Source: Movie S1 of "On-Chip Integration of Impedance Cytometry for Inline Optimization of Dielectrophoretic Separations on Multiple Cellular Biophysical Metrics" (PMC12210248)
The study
The authors build a microfluidic chip that separates live from dead pancreatic cancer cells by dielectrophoresis (forces on cells in non-uniform electric fields), then measures single cells electrically in each outlet by impedance cytometry, all in low-conductivity medium.

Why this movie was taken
It looks at the impedance stage while the measuring voltage is being chosen. Single greyscale microscope view, no fluorescent marker described. Three coplanar gold electrodes (25 µm wide, 15 µm apart; the parallel dark bars) cross under a narrow flow channel (about 50 µm wide and deep; between the two bright lines). AC voltage is applied to the central electrode and current is read at the two side ones. Cells are probably the study's patient-derived pancreatic cancer cells (MAD-T608, GFP-transfected). Exact sample, voltage, frequency, conductivity, flow rate, use of viscoelastic (PEO) fluid, flow direction and frame timing are not stated for this movie; no scale bar or clock.

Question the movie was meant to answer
How do cells behave as they flow over the impedance electrodes in low-conductivity medium?

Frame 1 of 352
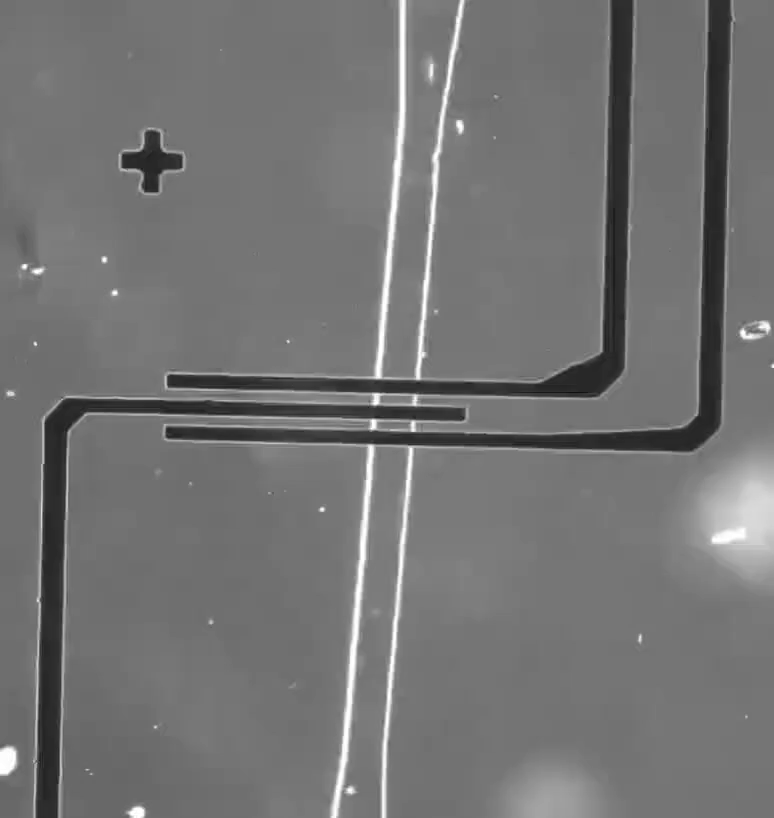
The system is a suspended cell, probably a patient-derived pancreatic cancer cell, carried through a channel only a few cell diameters wide and across three electrodes. A living cell is a conductive, ion-rich cytoplasm wrapped in a thin insulating membrane. At low frequencies the membrane blocks current; at higher frequencies current couples through it and reports on the interior. Each passing cell should therefore disturb the current between the central and side electrodes, first on one side and then on the other. A dead cell with a leaky membrane loses its ions and gives a different signature.

Low-conductivity medium complicates this. An intact cell's interior can then be more polarizable than its surroundings, so the same field that measures it may pull it toward the electrode edges, where the field is strongest (positive dielectrophoresis). The movie probes whether flow drag carries cells past or the field deflects, slows or holds them.

For now, one bright body, drawn out along the channel and perhaps a cell smeared by its motion, lies far beyond the upper electrode, near where the channel widens. No cell is distinguishable in either electrode gap or held at an electrode edge, although one above the opaque metal could be hidden. Faint spots beyond the lowest electrode may be cells or debris. One frame cannot show flow direction or whether voltage is on.

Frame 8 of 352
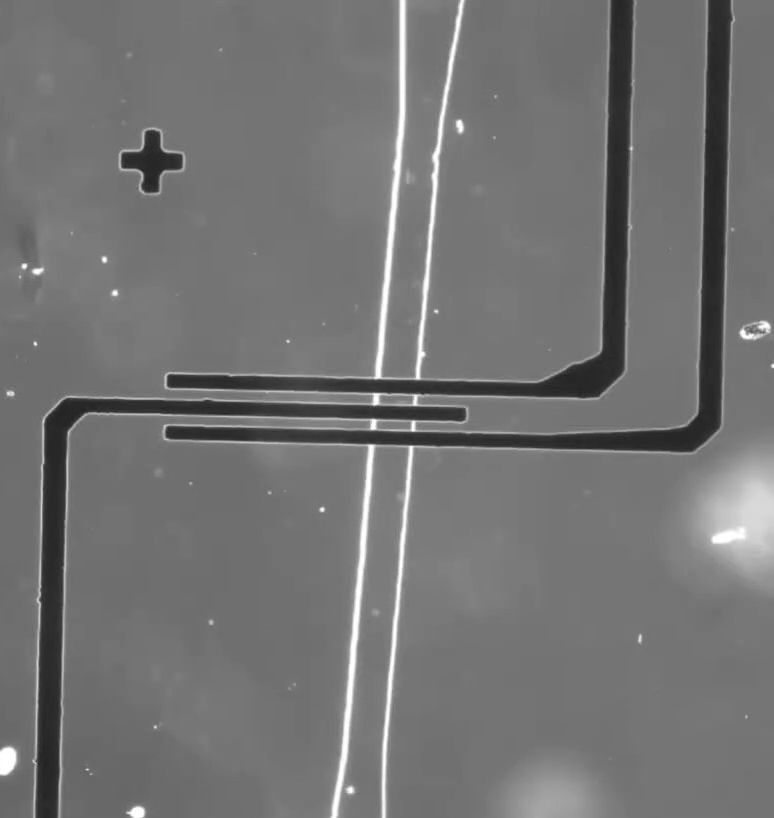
Flow drag is dominating and carries suspended material from the lowest electrode toward the uppermost. One faint, thin particle enters beyond the lowest electrode, advances about 200 to 250 µm in each frame, crosses the array between two frames and continues out of the far end. Its advance over the electrodes, about 205 µm, differs little from its steps before and after, so nothing detains it. It is narrower than a typical pancreatic cancer cell and is probably debris or a cell out of focus. Such streaks are stretched by travel during the exposure, so their length is not cell shape. The bright, elongated body near the far upper end in the first frame is gone by the next, as expected if it left downstream.

No cell accumulates at an electrode edge, so there is no sign yet of dielectrophoretic capture. This says little about the field, because dielectrophoretic force grows with particle volume and a thin fragment would escape even a strong one. Voltage may also be off. A faint smear in the gap between the upper and central electrodes is too weak to call a cell.

The faint spot beyond the lowest electrode has stayed put, so it is more likely stuck material than a flowing cell.

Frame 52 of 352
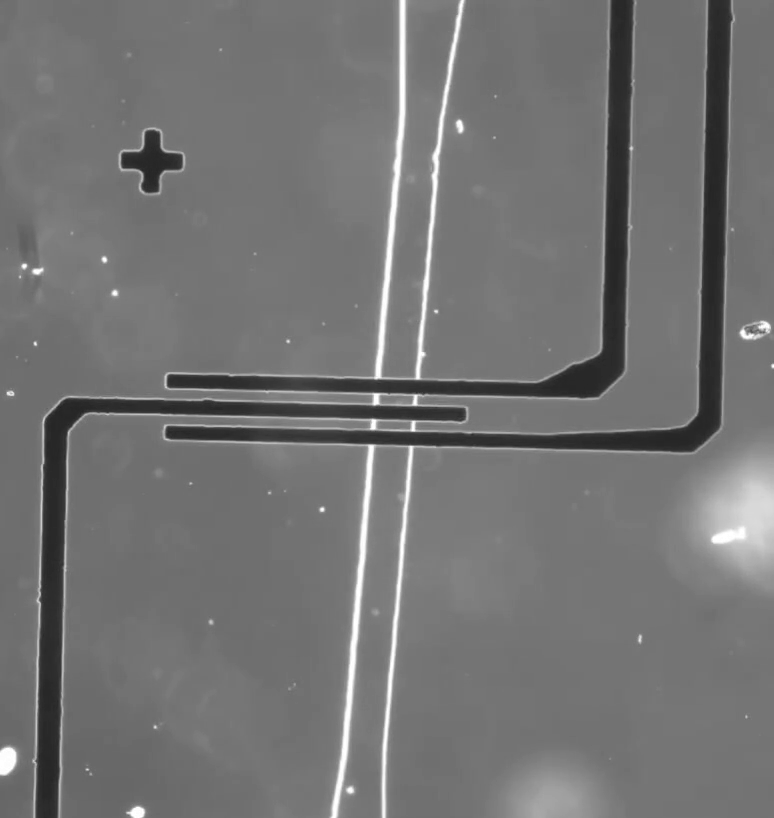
A whole cell crosses the electrodes in this interval and flow simply carries it on. A bright body, roughly 17 to 20 µm wide and twice as long because it moves during the exposure, enters from beyond the lowest electrode, reaches the array, and in the next frame lies well beyond the upper electrode. Its size is plausible for a pancreatic cancer cell. It advanced about 320 µm in the frame before the array and about 305 µm across it, so the field, if on, neither stopped nor clearly slowed it. A high path, far from the electrodes on the channel floor, could also explain this.

Its next step was only about 160 µm, but a small particle near the wall shortened its step by about half as well. Frames are therefore unevenly spaced in time, and slowing can be trusted only when neighbours keep their pace.

Thinner streaks, probably debris or out-of-focus particles, cross the same way. Traffic is sparse, which suits a measurement needing one cell at a time. Nothing builds up at the electrode edges, and the faint smear in the upper gap persists, so it is more likely stuck material or background.

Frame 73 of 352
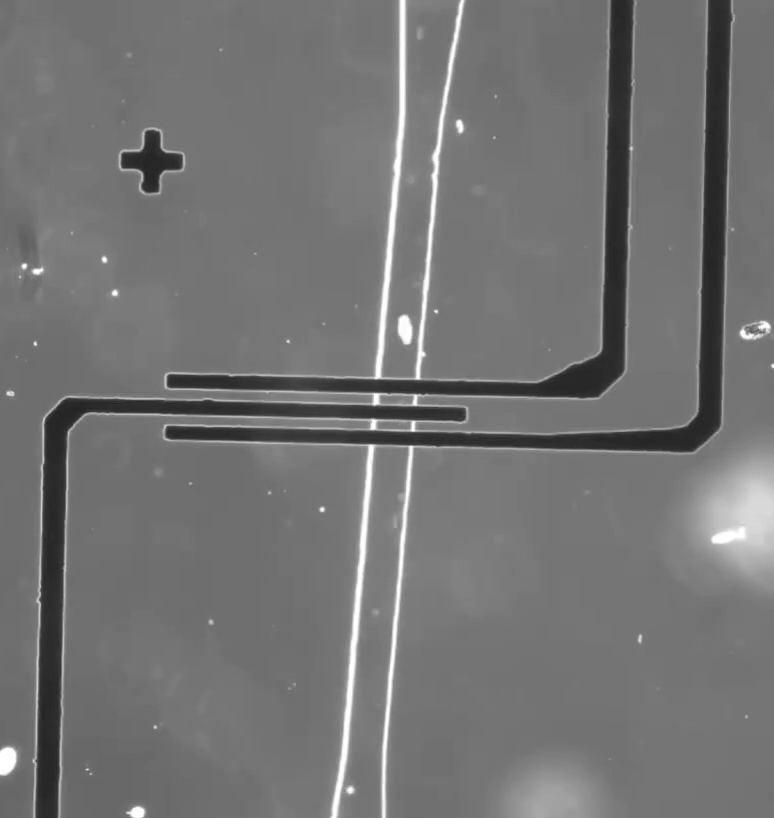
A second cell-sized body crosses the array, and this one slows there, the first hint that the field or the floor is acting on cells. It enters beyond the lowest electrode, advances about 240 µm per frame, then shows on both sides of the central electrode as it passes over the metal. In the next frame it lies only about 130 µm farther on, about 50 µm beyond the upper electrode. Small particles in the same interval still advance about 275 to 300 µm, so neither uneven timing nor a general drop in flow explains the lag. Positive dielectrophoresis drawing the cell toward slower flow near the electrode-bearing floor would explain it, as would a path that was already low.

The body is roughly 20 µm wide and over twice as long, and it was broader and tilted when it entered. It may be two cells joined end to end rather than one cell smeared by motion. That matters electrically, because the current disturbance grows with cell volume and a doublet could read as one large cell.

The thin streaks are probably debris. Nothing stays at an electrode edge, so capture is still unsupported.

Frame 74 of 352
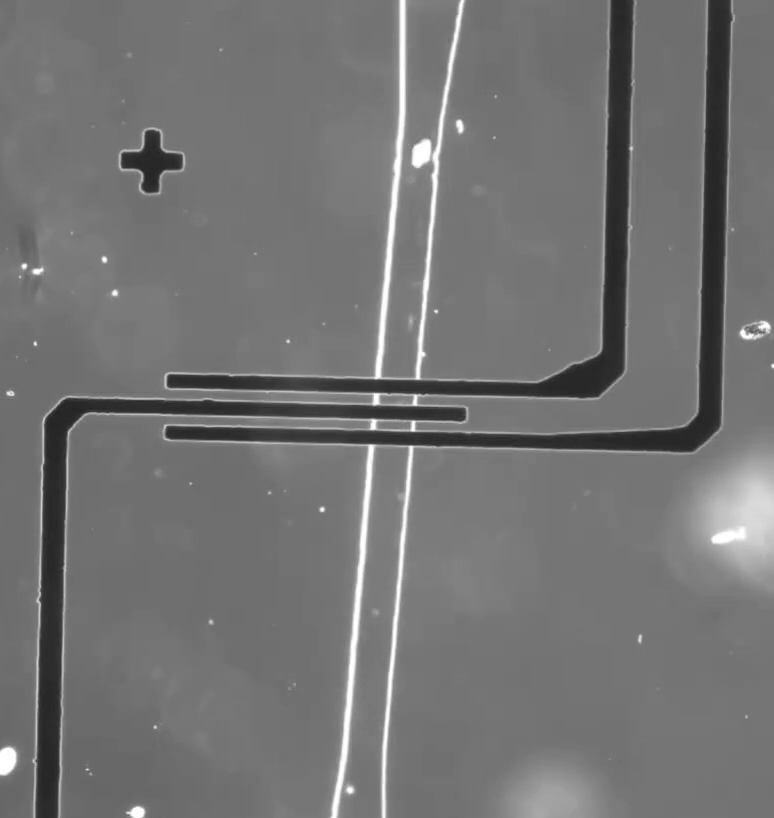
The cell-sized body has escaped the electrodes and flow is carrying it away. It now lies about 275 µm farther downstream, while a thin particle advances slightly more, about 310 µm. The body has therefore regained most of the free speed it lacked while crossing, which fits a slowing that is strongest over the array. The large steps of both probably also reflect a longer frame interval.

Its outline changes with this move: about 30 µm across and 40 to 45 µm long, angular and tilted to the channel, where one frame earlier it was narrow and aligned with the flow. It had the same broad, tilted look when it entered. Motion blur stretches an object along the flow and cannot widen it, so a doublet or small clump tumbling in the shear is more likely than one cell. Such a clump would read as one oversized particle in impedance, with a signal depending on its orientation.

The fainter, thinner streak near one wall is probably debris. Nothing is retained at the electrodes.

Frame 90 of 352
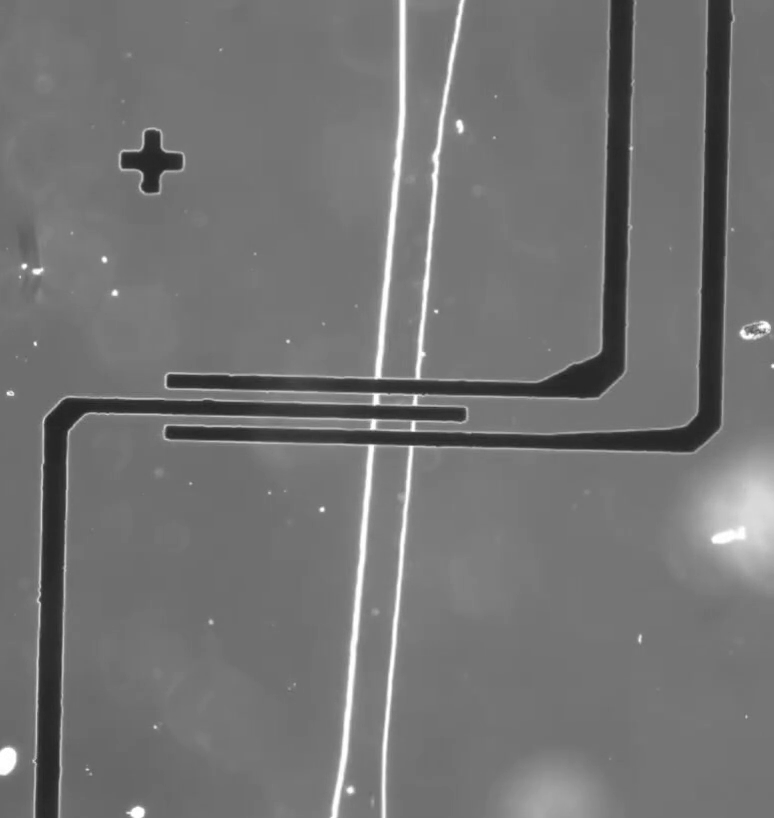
The channel has emptied: the large body, probably a doublet or clump, has been carried out through the downstream end, since one more step at its last speed takes it out of view and it is absent from the next frame. At about 30 by 40 µm it nearly filled the 50 µm channel, yet it did not lodge there, even beside the small irregularity in the wall, so drag exceeded any adhesion to the surfaces.

No other cell-sized body passes in this interval, only a few faint, thin particles that leave in the same direction. Cells therefore arrive irregularly. Such spacing helps impedance cytometry, because two cells over the electrodes together would blend their signals.

Weak spots in the channel stay put and are probably stuck material. No cell is held at a visible electrode edge, but with no cell crossing, this quiet spell says little about dielectrophoresis.

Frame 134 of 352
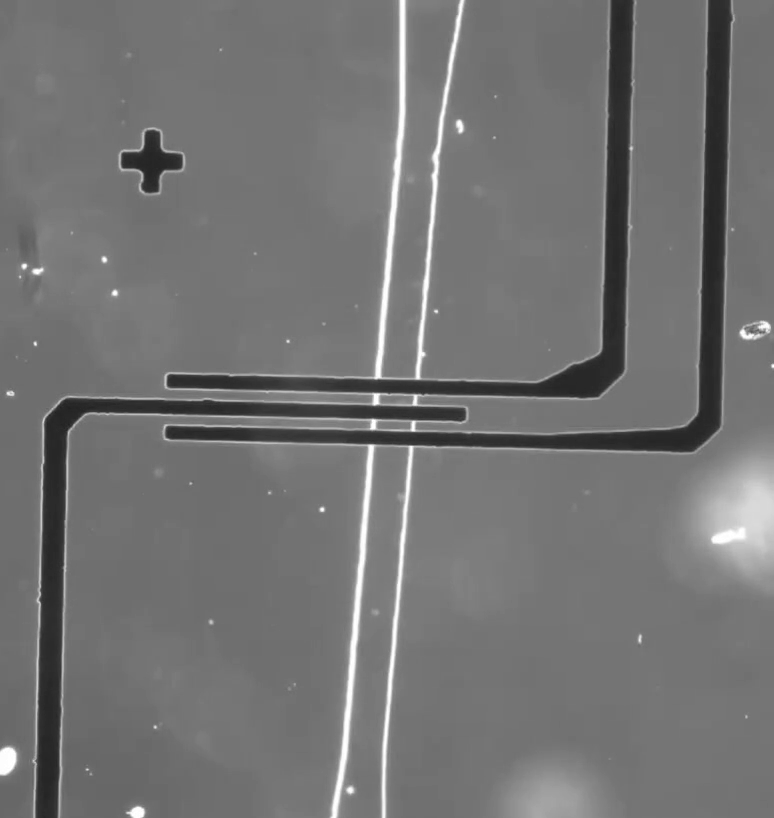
Only small particles travel through now, and drag carries them across the electrodes without detaining any. Thin streaks, roughly 5 to 10 µm wide, can be followed from the lower end, over the array and out of the upper end. One advanced about 315 µm just before the array, 280 µm over the lower part of it and 375 µm just after, a spread no larger than the uneven frame timing gives. Those very close to a wall advance only about 100 to 125 µm per frame, while those farther from it reach about 280 to 370 µm, as expected for flow that is slowest at the walls.

These particles are too narrow for a typical pancreatic cancer cell in focus, so they are probably debris, cell fragments or blebs. The dead-cell part of such a sample could supply them, but nothing here shows their origin.

Their free passage is weak evidence about cells: dielectrophoretic force grows with particle volume, faster than drag, so a field that lets fragments pass could still slow a whole cell. The visible electrode edges and gaps stay clear apart from the unchanged smear. No whole cell crosses, and the voltage state is unknown.

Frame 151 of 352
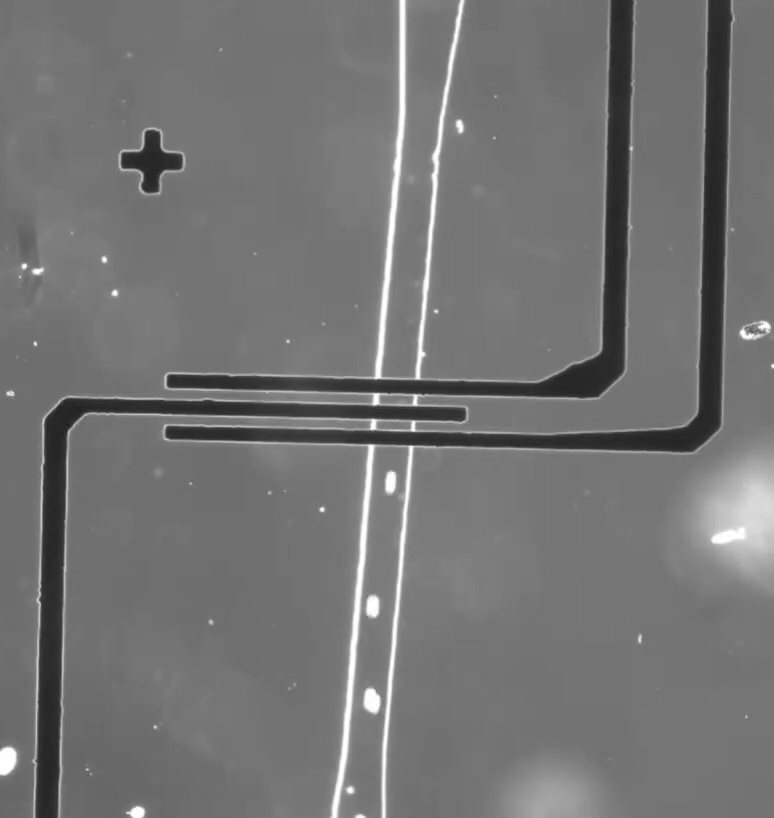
Cells now arrive in a burst, after only thin streaks had passed. The leader enters at the far lower end, two more follow in the next frame, and now four bright bodies, one only partly in view, are strung along the channel before the lowest electrode. The first two advance about 215 to 270 µm per frame toward the array; the third, just past the wider inlet end, covers about 170 µm. The three complete bodies are about 18 to 26 µm wide and 35 to 41 µm long, so they could be single cells lengthened by motion; the broader third, which turned as it entered, may be a doublet. Clumping before entry or uneven feeding from the outlet could produce such bursts.

They sit near the midline, about 145 to 195 µm apart, farther than the 105 µm electrode array, so at this spacing they could still be read singly. Their even shapes show no obvious field-induced chaining, and no body is held at a visible edge. None has yet reached the electrodes; whether each slows there, as the last large body did, is the test that follows.

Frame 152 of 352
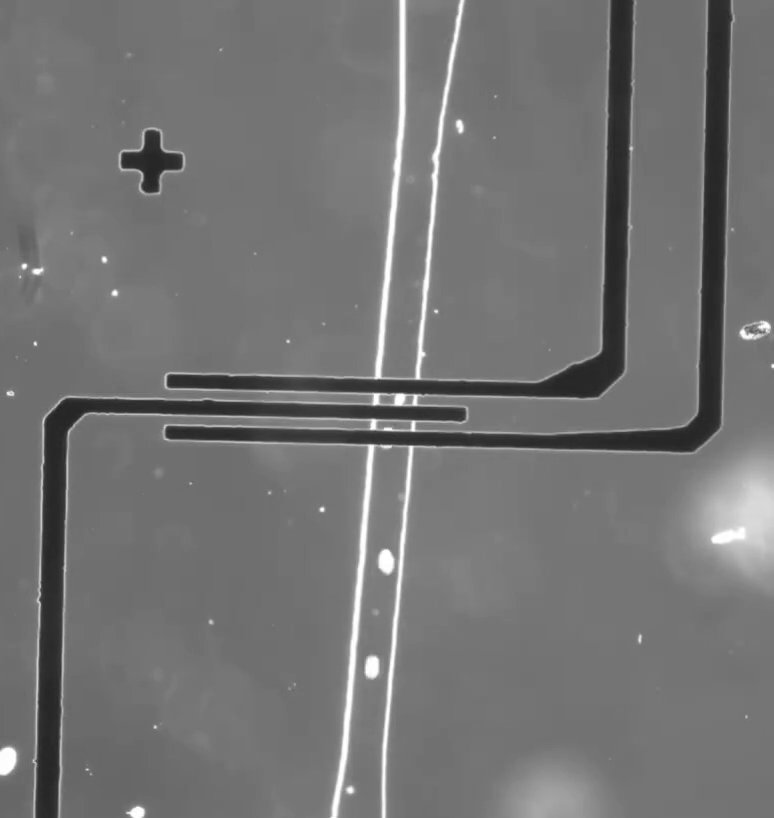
Flow is carrying the burst onto the electrodes, and the leader slows sharply there. Each body keeps its order, shape and sideways position as it advances. The leader, now in the upper gap, advanced only about 130 µm while the others, still before or only just reaching the array, covered roughly 215 to 265 µm, so uneven frame timing does not explain its lag. Positive dielectrophoresis could explain it by drawing the cell toward the floor, where friction slows the flow and the field is strongest. But it may simply have travelled lower in the channel, and its height and the voltage are unknown. The earlier large body lagged in the same way while small particles beside it kept their pace.

The second body, showing on either side of the lowest electrode, advanced most, but it has only just come within reach of the strong field and has not yet been tested.

The cells may no longer be read singly: the first two are now only about 60 µm apart and lie over the array together, so their current disturbances could overlap.

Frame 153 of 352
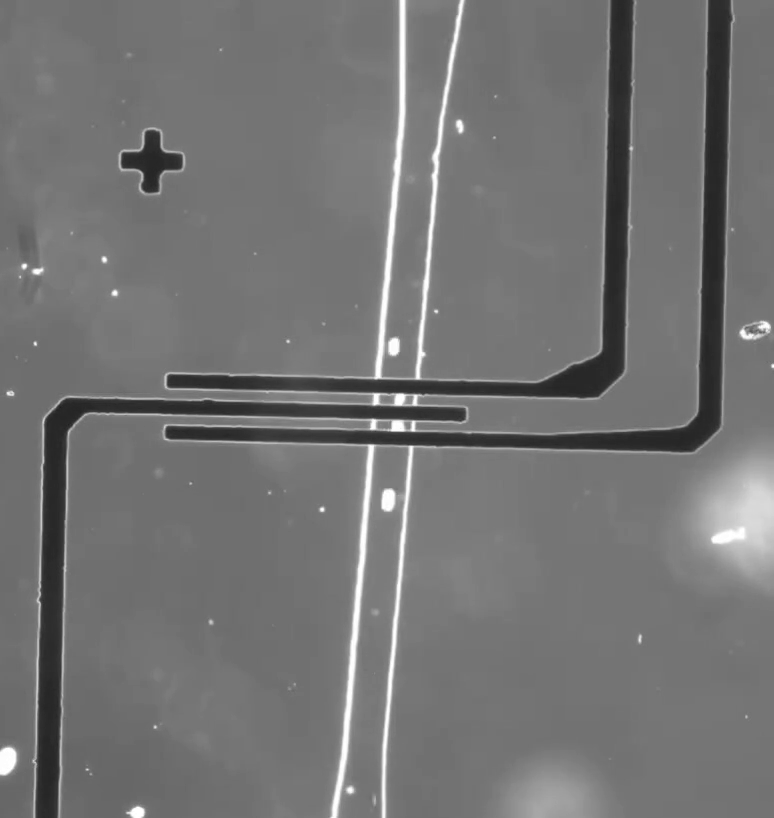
A cell appears to have been stopped over the electrodes, the first good sign that attraction can beat drag here. The leading body keeps the same shape and position between the central and upper electrodes, while cells farther back still advance about 210 to 260 µm. Positive dielectrophoresis could do this by pulling a polarizable cell down to the high-field electrode edges and holding it there. Sticking to the floor is an alternative, and the hold spans only one frame interval so far.

Matching by order and sideways position, the second body passes the held one on its other side and leaves beyond the upper electrode, but covers only about 140 µm after about 260 µm before. Slowing over the array is therefore shared, though it ends in capture for only one of them. The third now fills part of the lower gap. Differences in height, size or membrane integrity could explain why one cell is held and another escapes: in other work, dead monocytes in low-conductivity buffer were hardly moved by dielectrophoresis at a setting that captured live ones [PMC5713632]. A held cell would disturb the signals of later ones.

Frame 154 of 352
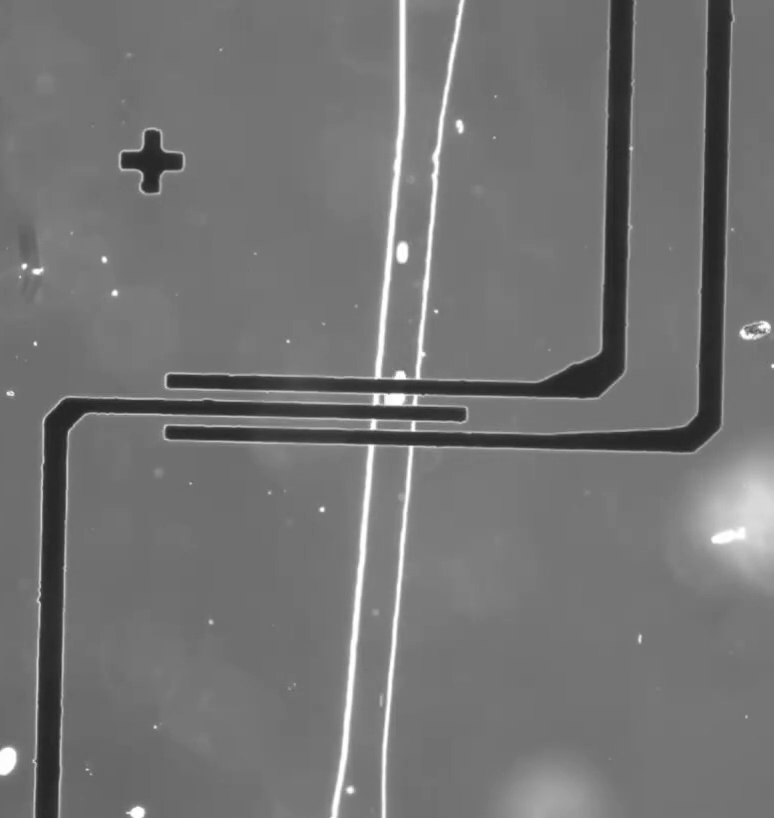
The next two cells are now working past the held one, and the crowding at the upper pair of electrodes looks more like passage than capture. The bright material in the upper gap has widened from about 16 to 32 µm while keeping the held cell's contour on one side, as the fourth cell comes alongside, displaced toward the free side of the channel. The third, probably the doublet, sticks out past the outer edge of the upper electrode, and the lower gap has emptied. Opaque metal makes both assignments probable rather than certain.

The third body has advanced only about 60 to 70 µm, whereas the fourth covered about 160 µm, the cell already past the array about 145 µm, and a thin streak far upstream about 155 µm. The shared, shorter steps point to a short frame interval, so the escaped cell shows no clear lingering slowing. The third body's extra lag is local. Positive dielectrophoresis could draw it toward the slow flow near the floor, or crowding around the held cell could obstruct it.

With three bodies over the array together, impedance signals would overlap.

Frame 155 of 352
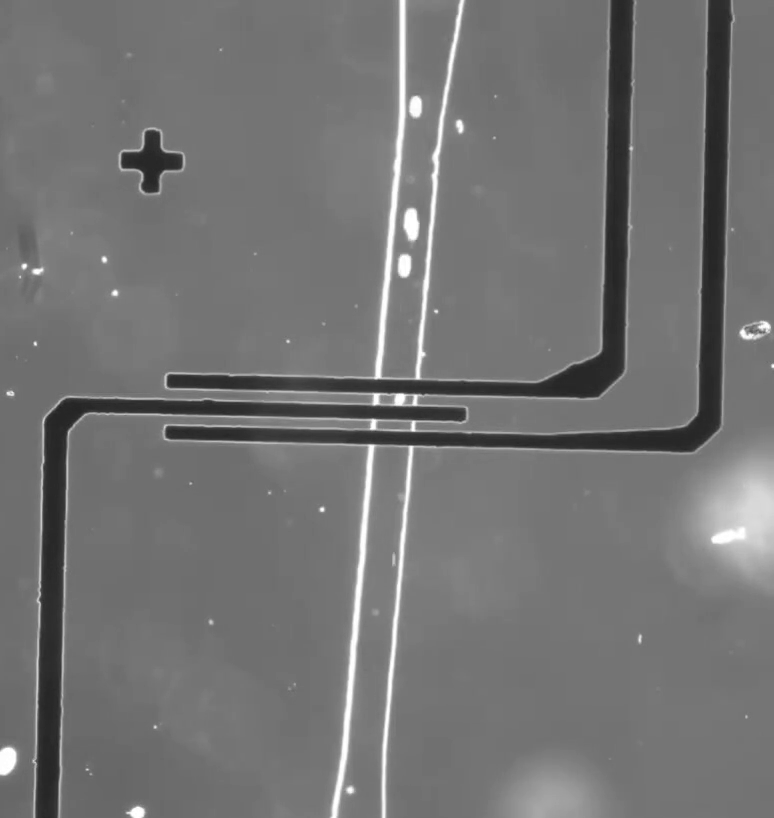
Drag has swept most of the burst onward while one cell stays captured. The wider material in the upper gap has shrunk back to about 16 µm, keeping the first cell's place and outline, now over three frame intervals. Its neighbour and the body that stuck out past the upper electrode are probably the two now beyond the array, judging by sideways position, having each moved roughly 205 to 260 µm. They were delayed at most briefly.

Capture is therefore selective. Positive dielectrophoresis could hold a cell travelling near the floor, where the field is strong and drag weak, and miss cells higher up; stronger adhesion by this one cell remains an alternative.

The earlier escapee now advances about 225 µm, against 145 µm before, and a thin streak approaching the array shows the same change, about 220 against 155 µm. The two are far apart in the channel, so uneven frame timing or a pulse in the whole flow explains this, not the field.

